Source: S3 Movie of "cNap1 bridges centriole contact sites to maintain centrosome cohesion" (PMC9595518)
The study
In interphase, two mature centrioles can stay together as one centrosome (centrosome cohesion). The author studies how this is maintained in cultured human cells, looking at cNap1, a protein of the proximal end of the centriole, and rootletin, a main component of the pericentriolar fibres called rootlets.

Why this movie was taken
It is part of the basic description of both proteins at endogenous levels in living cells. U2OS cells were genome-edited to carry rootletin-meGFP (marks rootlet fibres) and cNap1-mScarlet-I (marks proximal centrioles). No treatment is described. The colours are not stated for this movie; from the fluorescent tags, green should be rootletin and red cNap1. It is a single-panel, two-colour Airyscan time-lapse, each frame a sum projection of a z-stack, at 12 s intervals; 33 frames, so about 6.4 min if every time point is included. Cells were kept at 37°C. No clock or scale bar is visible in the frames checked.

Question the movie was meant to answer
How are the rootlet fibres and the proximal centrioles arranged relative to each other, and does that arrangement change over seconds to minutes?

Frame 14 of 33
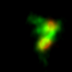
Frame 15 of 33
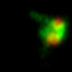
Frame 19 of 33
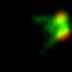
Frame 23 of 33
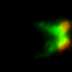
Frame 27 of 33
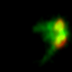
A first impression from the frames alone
A free outward rootlet appears to become the lasting bridge. Frames: in frames 4-13 this centriole carries a thick rootlet pointing away from the gap. It comes alongside the other cNap1 focus in frames 14-16, points past it in frame 17, and after frame 18 no separate thick arm is seen on that side; a dense bundle instead occupies mostly the same flank of the gap for the rest of the movie. Inference: existing rootletin is recruited as a linker by swinging a free arm across, with no new assembly needed. This is more specific than the denser-bridge state already noted. Overlap in projection is the main alternative.

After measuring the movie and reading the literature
A side rootlet ends up between two centrioles
In the one cell filmed, a thick fibre that stuck out sideways from one centriole came, in the flattened image, to lie along the gap to the other centriole within about a minute and stayed there, but the movie cannot tell whether it ties the two together or only lies in front of or behind the gap.

What is missing comes first. The movie is a z-sum of one cell, so contact in depth cannot be tested, the late bundle carries no mark proving that it is the early arm, and the one test of real 3D rearrangement did not support it: a rigid body that merely tumbles fits the tracked frames within about 1 pixel, and simulated non-rigid data fit equally well.

What is seen, in 1 of 1 cell: the lower centriole at first holds a thick rootlet at right angles to the line joining the pair. Relative to the partner, the arm turns smoothly from about 270 degrees in frames 4-9 to 348 degrees in frame 14, and it stays within about 20 degrees of the partner's direction wherever it is measurable from frame 18. The old sideways sector falls from 21% to 3% of green while the gap rises from 16% to about 26%. At matched spacing the weakest point between the foci is 47-128 in early frames and 152-254 in late ones. The arm side is the stronger route in 13 of 16 late frames, against 4 of 9 early ones. When the foci move apart in frames 29-32, that route still spans the gap.

What went against a clean conversion: the gap already held weaker green; the partner's rootlet fills the other flank as well, and summed signal is balanced; in frame 17 the arm lies beside the partner and the gap path drops to an early value; bright pixels are clipped.

The mechanism also needs correcting. In projection the arm hardly swings: it points at 30-43 degrees in frames 4-13 while the line joining the centrioles turns by about 50 degrees. The partner appears to move into the arm's path.

Whether this makes a link is untested. Axial resolution is 913 nm, as large as the pair, so the original stacks might not settle it either. New assembly within a minute is unlikely given earlier FRAP work. The only comparable movie, S2, has no sideways arm.

The source paper uses this movie for Fig 1D and says rootlets can form contacts or move independently, but it follows a rootlet of the other centriole. The 2018 paper already reports roots that pivot, stay at the interface, and part as centrioles move. What is added is one outward rootlet followed into the gap in one cell. I rate this a modest instance of known behaviour; a bleached or converted mark on the arm would be decisive.

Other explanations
Probabilities overlap because (a) and the alignment can both hold.
(a) Overlap in the z-sum: arm lies above or below the gap, untied. About 50%. FOR: axial resolution 913 nm against a projected spacing of about 0.45-0.9 um; frame 17 shows the arm beside the partner. AGAINST: bundle stays for 15 frames and still spans the gap as foci separate in 29-32; an overlying fibre could do this too.
(b) Rigid tumbling of pair plus arm, no rearrangement. About 25%. FOR: fits the tracked frames within about 1 px. AGAINST: the fit excludes frames 14-16 (tips mistracked) and 18-33; the paper marks independent movement of another rootlet in this same cell, so not everything is rigid. An earlier fit that included the thin tail left 3.2 px, but with two bad arm tips and unreliable tail tips, so it does not count against.
(c) Bridge made mainly of the partner's short rootlet. About 15%. FOR: other-flank signal rises 504 to 1249; it is the stronger side in frames 22, 23, 33. AGAINST: the arm is followed into the arm-side flank in frames 12-17 and that side is stronger in 13 of 16 late frames.
(d) New assembly in the gap. Below 5%: steady total green, possibly rescaled; slow exchange.
(e) Cropping, focus or display scaling as the whole cause. Below 5%.

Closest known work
Nearest: PMC5918241 (opened), same author, 2018. Same: live Airyscan of endogenous rootletin-meGFP; distal root ends pivot about a steadier proximal end in split and cohered centrosomes; roots kept at the interface; centrioles split and remerge; slow exchange; roots of different colours engage after cell fusion. Differs: PCM marker rather than cNap1, Cal51 cells; on remerging, roots 'did not necessarily join but could alternatively contact the PCM'. Left as new: only the frame-by-frame following of one outward rootlet into the gap, in one cell.
PMC9595518 (opened, source): dynamic rootlet contacts stated in general.
PMC4441491 (opened) and PMC9597181 (opened): rootletin filaments link centrosomes; no live fibre tracking in the passages read.
PMC7044459, PMC10901237, PMC10883960 (abstract openings only): linker components and function.

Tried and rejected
Rejected: loss of the arm by cropping in frames 24-30 and 32; denser gap only because foci are closer; swinging arm as the main motion in projection up to frame 13; focus-tracking error. 
Failed or uninformative: rigid body test with tail, bad tips; unconstrained two-vector rigid fit gave absurd lengths of 309 and 62 px; length-limited fit accepts rigid tumbling, and controls show it cannot separate the two; arm tip beyond the partner after frame 18 uninformative; tail angle detection jumps in frames 13 and 15. 
Six literature searches found no report of this event.

